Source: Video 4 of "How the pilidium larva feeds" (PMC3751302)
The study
The authors use high-speed video of lab-reared pilidia, the planktonic larvae of the nemertean worm Micrura alaskensis, to find out how they feed on small swimming algae (cryptomonads, chiefly Rhodomonas). The hat-shaped larva has two lateral lappets, an anterior and a posterior lobe, a primary ciliated band along their margins, and a buccal funnel leading from between the lappets to the stomach.

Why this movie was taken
Events were too fast to follow in real-time recordings. It joins excerpts of six low-magnification sequences, shown one after another, of four-week-old larvae; some clips may show the same individual. Each larva is held by suction at its apical end on a glass capillary (right in the first and last frames), in water with algal cells. No fluorescent markers; the background is dark in the first frame and light in the last. A drawn circle in the first frame is not explained. Recorded at 500 fps, played at 30 fps (about 16x slow motion); the file contains many repeated frames. No clock or scale bar is visible in the frames supplied.

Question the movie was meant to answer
What do the larva's body parts and nearby algal cells do during feeding, and does this differ between sequences?

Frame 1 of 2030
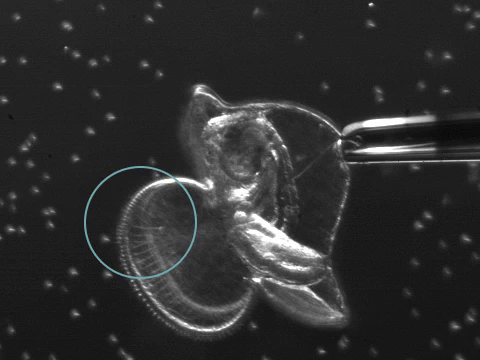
The pilidium feeds by combining ciliary currents with muscular reshaping of its body. In pilidia generally, the primary ciliated band along the lappets and lobes drives water past the margins, and cells drawn between the lappets can pass up the buccal funnel to the stomach. Cilia work continuously, whereas catching a swimming alga may also need a fast, local muscular response. At 500 fps, the movie can test whether lappets and lobes move when an alga arrives, and whether the alga is kept or escapes.

Here the larva is tethered by its apex, so its cilia should move water past the body instead of propelling it. A lappet is spread widely, its rim finely beaded by the ciliated band, probably reflecting coordinated groups of beating cilia; fine radial strands inside it are probably muscle fibres. Another thin strand crosses the clear interior from the apex toward the gut, probably the apical muscle. The rounded chamber is probably the stomach, and the bright, folded tissue nearby probably belongs to the developing juvenile, as expected at four weeks. Algae surround the larva, a few close to the lappet rim, but one frame shows neither their paths nor any capture. The larva looks open and ready to feed, with no lappet contraction evident.

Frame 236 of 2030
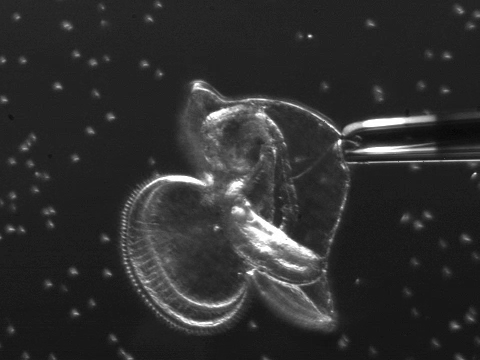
The larva catches an alga that its own current had just carried away. The cell first travels outward across the lappet's face, speeds up several-fold as it crosses the rim, and then nearly stops just outside for about 16 frames (0.03 s or less). Only then does the nearby margin flatten inward, while the rest of the lappet stays spread, and the alga reverses and passes back over the bent rim. This local response suggests that the alga is sensed near the ciliated band and that nearby muscle contracts. Along the bent stretch the beaded pattern of the cilia fades, so the band probably slows or stops there, letting water turn inward, although the bent rim may also have left focus.

The margin rounds out again with the alga deep inside. The alga slows more than tenfold and turns toward the lappet base, probably in weaker currents toward the buccal funnel. It is retained, but swallowing is not yet visible. A fold beside the gut also becomes clearer and one lobe tip draws inward slightly; these could be funnel opening and a wider muscular response.

Most surrounding algae have not moved, so they are probably settled on the chamber surface rather than suspended around the larva, as I implied earlier.

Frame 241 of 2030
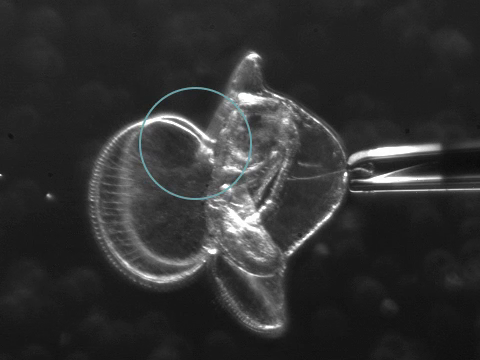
The movie has cut to another sequence, so the larva's new posture is not a response to the earlier catch, and that alga's swallowing remains unseen. This larva, possibly the same individual, is again in an open feeding posture. Its lappet is broadly spread, with fine radial strands, probably muscle, behind the beaded ciliated band, and both lobes are extended. Holding this shape should let the band draw water inward while keeping the space between the lappets open.

Two sharp algae lie outside the lappet's free edge, but neither has visibly triggered local bending. The drawn circle covers the gap between lappet and lobe, perhaps marking where to watch for the next alga or response. The thin strand from apex to gut, probably the apical muscle, is nearly straight, though one posture cannot show whether it is contracting.

Most background algae are now strongly blurred, consistent with cells settled on a surface well away from the larva's focal plane.

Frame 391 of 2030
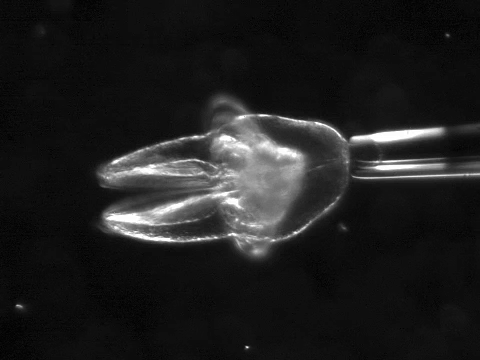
This larva captures an alga through opposed movements of its two lappet margins. The cell is first carried outward within the lappets' outline, close to the lobe and inside the area the circle marked. As it crosses the nearly overlapping margins they begin to part, one bulging outward while its partner is pulled inward. The alga slips just past the bulging edge, reverses within a few frames, and enters the gap between the margins, then passes the tucked one, which is by now sharply bent. The split suggests that each lappet's muscles are controlled separately. The bulge probably enlarges the space between the lappets and sucks in water strongly enough to reverse a cell already on its way out. The timing favours detection at or near the ciliated band.

The alga then slows strongly, drifting toward the lobe opposite its entry, while the margins partly relax. It is retained, but swallowing is unseen.

The movie has since cut to a third sequence. Here the larva is seen edge-on, with both lappets in profile and the channel between them open, so unequal lappet movements should be easier to tell apart. No capture is evident yet.

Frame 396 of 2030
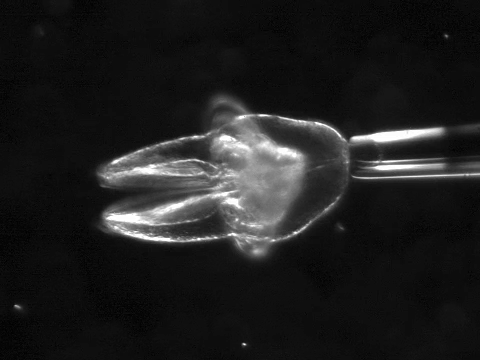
The larva holds its open posture while its cilia probably keep water moving past it. Over about 10 ms or less, both lappets, the channel between them and the lobes keep their shape, so no muscular response has begun.

The algae, by contrast, all shift slightly in roughly the same direction, away from the apex and toward the level of the lappet tips or past them. The one below the lobe also moves a little closer to the larva. A shared direction suggests the cells are mostly being carried by water, as expected when the cilia of a tethered larva push water backward instead of driving the body apex-first. General drift in the chamber, or some swimming by the algae, could also contribute over so short a time. Unlike most algae in the first sequence, these cells are probably suspended. None is near a lappet margin, so the lack of bending fits a response triggered only at close range, but does not test it.

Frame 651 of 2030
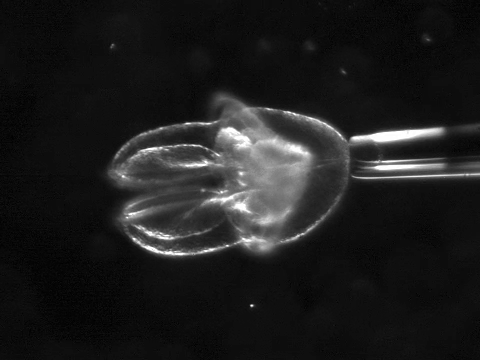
The larva catches an alga with a large swing of one lappet. At first the ciliary current does the work: all parts hold still while the marked alga glides in past the lobe, then speeds up beside the lappet tip, as expected nearer the beating band. Other algae on both flanks also converge on the larva, which favours a ciliary current over general drift.

Only with the alga at the tip does that lappet swing far outward, its inner margin ballooning, while its partner shifts much less. The alga reverses course and is soon between the lappets. Water rushing into the enlarging space probably sucks it in, since the cell's earlier path led past the tip.

The lappet then swings back, and both lappets end shorter and rounder, as does the apical dome. Lappet muscles have probably contracted, pushing internal fluid or gel elsewhere. The alga now probably lies near the lappet base, close to the buccal funnel; swallowing remains unseen.

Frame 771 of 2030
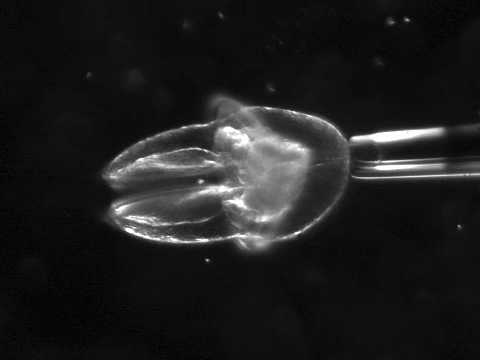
The larva returns to its open feeding posture while holding the alga between its lappets. Both lappets gradually lengthen and slim, and the outer edge of the one that swung most draws back toward the body. This is probably muscle relaxation, with the larva's internal gel and elastic walls restoring the shape. The recovery is much slower than the outward swing.

The alga shifts slightly inward at first, then hovers near the lappet base and creeps a little back toward the tips. It is therefore trapped in nearly still water rather than being carried steadily into the buccal funnel. Residual flow from the reshaping lappets, or its own swimming, could explain the creep.

Outside, algae on both flanks keep moving away from the apex and toward the larva, so the ciliary current continues without obvious reversal. Catching and swallowing thus appear to be separate steps: retention needs no continued lappet swing, and swallowing is still unseen.

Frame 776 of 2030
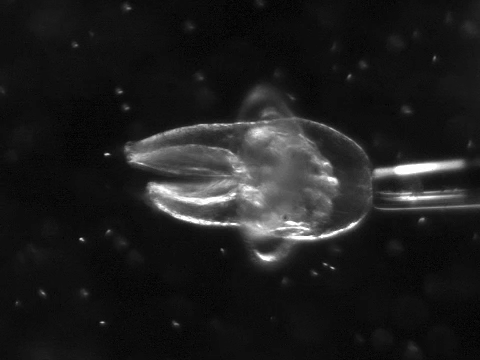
The movie has cut to a fourth sequence, so the previous alga's fate remains unknown and the new posture is not part of that larva's recovery. This larva, possibly the same individual, is again edge-on and in a feeding posture. Its lappets are extended with a narrow channel between them, and no alga is visible inside. One lappet reaches farther than the other, which could reflect unequal muscle tone or just a tilted body. The blurred folds projecting from both flanks are probably lobe margins outside the focal plane.

Many more algae surround this larva, so encounters may be more frequent. One lies just beyond the tip of the longer lappet, close to where the last larva's swing began, yet neither lappet is visibly ballooned outward. The alga may still be too far from the ciliated band to trigger a response. Neither it nor the larva has moved since the cut, too brief a period to show any current or rule out a response.

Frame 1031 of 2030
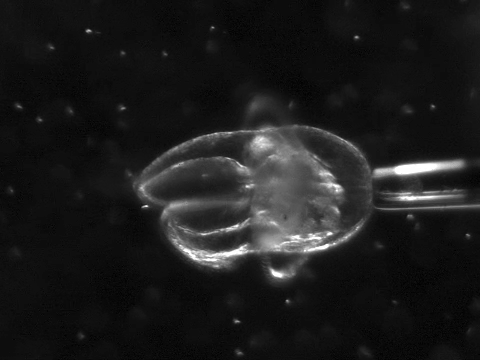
The larva makes a lappet swing that takes in two algae at once. A blurred alga slips out from the shorter lappet's flank beside its tip, and that lappet then bends within a few frames, so this cell is probably the trigger. The lappet swings far outward from a pinched base, its end ballooned, while its partner at first keeps its length. The blurred alga rounds the tip into the opening. A sharper one drifting past on the same flank, well beyond the tip, reverses and follows it in, so the inflow reaches more than the target. The alga first seen beyond the longer lappet's tip only stalls, then drifts away uncaught.

After the lappet returns, it responds again. Its tip thickens, its outer wall bulges and crumples, and a third alga, seen until then against its outer face, moves into the channel. Both lappets stay shortened and the margins nearly meet, probably because muscle is still contracted and displaces internal gel.

The first alga hovers deep inside and the third creeps toward the tips. The one drawn in from the flank has moved back along the channel and is now emerging, either squeezed out or swimming. No swallowing is visible.

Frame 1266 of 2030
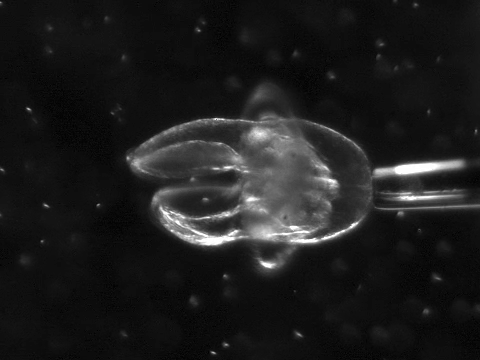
The larva recovers from the swing and probably keeps two algae, even though one escapes. The margins stay pressed together at first, and the shorter lappet's outer wall bulges further over its pinched base. The channel then reopens, the longer lappet extends, and the shorter one's bulge subsides, though its wall remains folded. This gradual, incomplete recovery suggests muscles relaxing while gel and elastic walls restore shape.

The alga that emerged at the tips drifts steadily away, so closing the margins did not hold it. Two others become clearer, apparently between the lappets and seen through their transparent walls: one creeps toward the base while the other, perhaps the earlier faint spot, edges toward the tips. Their slow, opposite paths suggest weak recirculation in sheltered water, or swimming, rather than steady transport into the buccal funnel. Algae outside still stream away from the apex and toward the larva's axis, so ciliary flow continues. Neither retained cell is seen being swallowed.

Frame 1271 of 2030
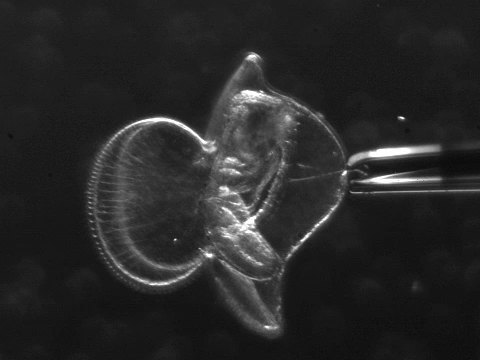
The movie has cut to a fifth sequence, so the fate of the previous larva's two algae remains unknown. This larva, possibly the same individual, holds an open feeding posture in side view. Its lappet is spread into a nearly complete disc, with radial strands, probably muscle, running toward the beaded ciliated band, and both lobes extend outward. The rim is smoothly rounded, without the tucking seen in the earlier side-view captures.

One sharp alga already lies within the lappet's outline, near its attachment beside one lobe. If it is between the lappets, this sequence may begin after capture and could show passage into the buccal funnel; the transparent lappet also allows the cell to lie outside it. The alga and the body show no clear movement since the cut, an interval too short to distinguish retention from slow transport. Few other algae are in focus, so a catch here should be easier to follow than in the crowded fourth sequence.

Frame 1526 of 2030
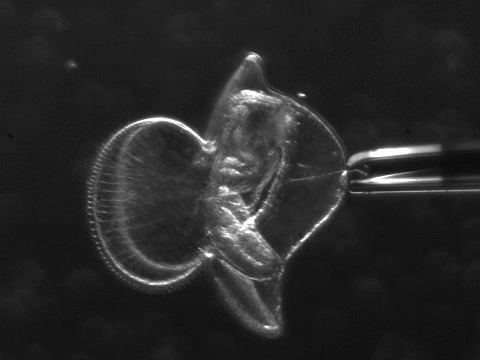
The larva is drawing in a new alga with ciliary current alone. The marked cell glides from beside the apex along the dome toward one lobe, following its curve and speeding up as it nears the lobe. This fits flow strengthening toward the ciliated band, and swimming is less likely to trace that path. Lappet, lobes and the strand from apex to gut all hold still, so an alga passing close to the dome triggers no visible response. Detection is probably confined to the band or nearby.

The alga first seen within the lappet's outline creeps toward the notch beside the opposite lobe, and probably the same cell then appears outside it. This weakens my suggestion that it was a captured cell heading for the buccal funnel: it either escaped or passed outside the lappet. Other algae stream outward beyond both lobes, suggesting that much water is pumped past without its cells being kept. The open posture thus sustains flow, while capture awaits the next encounter.

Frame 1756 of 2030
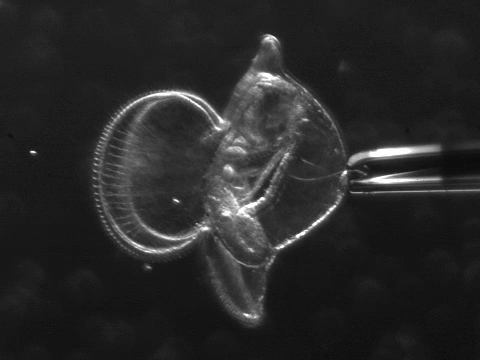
The larva catches the alga it was drawing along its dome, now with the lobe joining the lappets in the response. The current carries the cell up the lobe; it is next seen just beyond the tip, on the lappet side. By then the lobe tip has blunted and the nearly overlapping lappet margins have begun to part beside it. With the alga still outside, this again suggests detection at or near the ciliated band.

The alga next appears deep within the lappet outline, while the lobe tip is hooked and the nearby lappet margin flattened. It then slows sharply, creeping toward the opposite lobe, so it is probably retained between the lappets.

The lobe straightens, but the body stays tilted around its tether. The strand from apex to gut bows, suggesting the body has shortened without tension in this strand; its own active contraction seems unlikely. Folds near the funnel also shift, perhaps opening it, but swallowing is unseen. Outside, another alga continues away past the lappet rim.

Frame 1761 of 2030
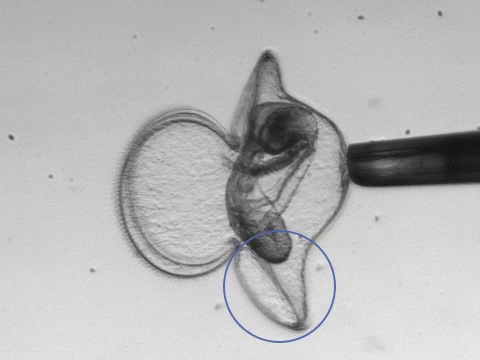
The movie has cut to the sixth sequence, so the last alga's swallowing remains unseen and the straightened body is not that larva's recovery. This larva, possibly the same individual, is side-on in an open feeding posture. Its nearly overlapping lappets are spread into a broad disc, their smoothly curved rims fringed by cilia, and both lobes are extended and pointed, without the blunting or hooking seen in the last catch.

Transmitted light now shows the gut more clearly. The rounded chamber, probably the stomach, has a dark centre that could be earlier food or simply thicker tissue. The dense oval near the circled lobe is probably juvenile tissue. The circle directs attention to that lobe, which may respond next. A small spot beside its base could be an alga, but its identity is uncertain. No bending, capture or clear flow is visible yet, and the time since the cut is too short to judge them.

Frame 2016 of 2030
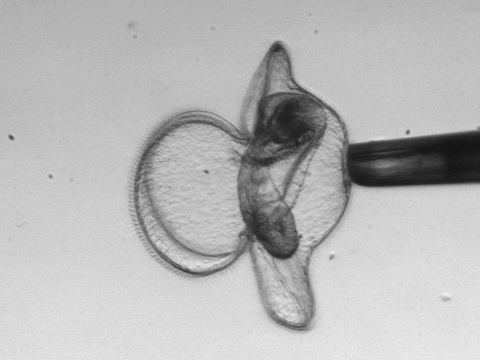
The larva catches an alga by reshaping the lobe it has just passed, with a smaller lappet response. The alga approaches from the apical side, crosses in front of or behind the lobe and leaves past its lappet-facing edge, probably carried by the ciliary current. It drifts outward for nearly 30 frames (0.06 s or less) while every body part holds its open posture. The pointed lobe then broadens, its edge flaring toward the lappets, and the nearby margin of one lappet bends inward, parting from its partner. The alga turns sharply and enters over that bent margin. Muscles probably opened the lobe and widened the entrance, helping water pull the alga in.

The alga then slows progressively and nearly hovers midway between the lobes, so it is probably retained between the lappets. The flare subsides first, while the lobe stays blunt, the margins stay apart and the body stays drawn toward the tethered apex, suggesting sustained contraction. Along the lappet rim the travelling waves of cilia nearly stand still for about 40 frames (0.08 s or less) before moving again, so part of the band probably pauses after the catch.

The spot at the lobe's base stays put, so it is probably part of the body wall. Other algae still stream away. Across sequences, the response seems to match where the alga passes, but swallowing is never seen.

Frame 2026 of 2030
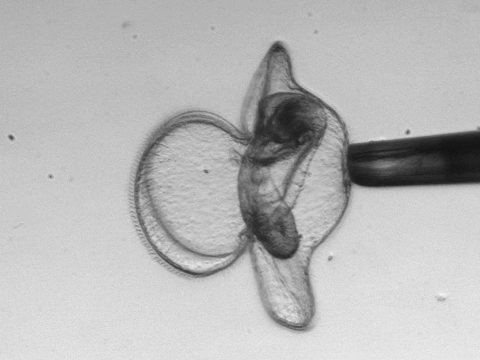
The larva keeps its caught alga in nearly still water while its cilia go on pumping outside. Over roughly 20 ms the alga between the lappets does not measurably move, yet suspended particles beside the body do: those on the apical side drift toward the blunted lobe, and those beyond the opposite lobe and the lappet rim drift away. This contrast supports earlier signs that the space between the lappets is sheltered from the main current. The slanted tufts along the lappet rim are probably cilia beating in metachronal waves, in which neighbours beat slightly out of step.

The lobe stays blunt, the lappet margins stay parted and the body stays shortened. Muscles may therefore still be contracted, though slow elastic recovery would also look static over so short a time. A few specks beyond the lappet do not move and are probably settled on the chamber. The alga has not entered the buccal funnel, so its swallowing remains unseen.

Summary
The pilidium feeds in two stages: ciliary currents bring algae to its margins, then brief muscular reshaping helps draw them between the lappets. In most captures the current has already carried the alga past the margin or lobe when it is reversed and pulled in. Times assume at most 2 ms per frame; repeated frames make these upper limits, so all six sequences total about 4 s or less.

- Frames 1–236 (0–0.47 s): an alga crosses the rim outward, the margin tucks inward, and the alga reverses and is caught.
- Frames 241–391 (0.48–0.78 s): the two lappet margins part as an alga crosses them outward, and it is drawn back in; the third sequence has begun by the end.
- Frames 396–771 (0.79–1.54 s): one lappet swings outward, an alga just past its tip is drawn in, and the lappets slowly recover.
- Frames 776–1266 (1.55–2.53 s): a swing takes in two algae and a second contraction a third; one later escapes and two are probably kept.
- Frames 1271–1756 (2.54–3.51 s): current carries an alga along the dome and past the lobe tip, then lobe and lappet margin deform and it is caught.
- Frames 1761–2026 (3.52–4.05 s): an alga passes the lobe, which then flares as the body shortens, and the alga hovers between the lappets.

Outside algae keep streaming, so pumping continues overall, although ciliary waves on part of the rim pause after the last catch. No swallowing is seen.

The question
The movie answers this partly. It clearly shows that larvae reshape when algae arrive, and that the algae reverse course, enter and slow sharply. The response differs: inward tucking (1–236), opposed margin movements (241 to before 391), outward lappet swings (396–651, 776–1031), lobe hooking with margin flattening (1526–1756), and lobe flaring with body shortening (1761–2016). Outcomes are more alike: every sequence ends with at least one alga held, and only the fourth shows an escape (776–1266). Some differences may reflect viewing angle, since the third and fourth larvae are edge-on. Individuals may repeat, muscle activity is inferred, and the algae's fate is not shown here. An extended clip (Additional file 12), which matches the sixth sequence, is described as showing the alga escape the buccal funnel and be recaptured.

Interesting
1. The larva responds at or just after the moment an alga crosses or passes the margin, with the part it passes (1–97, 241–305, 561–601, 1577–1629, 1829–1881). The delay is roughly 30 frames or less. One alga passing close to the dome, and two leaving past the rim beside the opposite lobe (1271–1526), trigger nothing. This could mean local sensing at the ciliated band that does not fire at every passing cell. Moderately sure, from few events. Test: touch band, lobe and dome with algae or inert beads while imaging calcium in nerves, cilia and muscle.

2. Caught algae hover or creep while outside water streams (651–771, 1031–1266, 2016–2026). The vestibule between the lappets may be a sheltered holding area, separating capture from swallowing. In this species each lappet also carries an inner ciliary band facing the vestibule, beating opposite to the outer one (PMC5655816), which could help hold cells. Fairly sure of the slowing, less of the cause, as algae can swim. Test: track neutrally buoyant beads and immobilised algae in three dimensions until swallowed or lost.

3. Lappets swing out quickly but recover slowly, with bulging walls and a rounder dome (396–771, 1031–1266). Muscles may work against internal gel that transmits force and restores shape. Moderately sure of the asymmetry, unsure of the mechanism. Test: relax the muscles with magnesium, measure gel stiffness, and map strain alongside labelled muscle fibres.

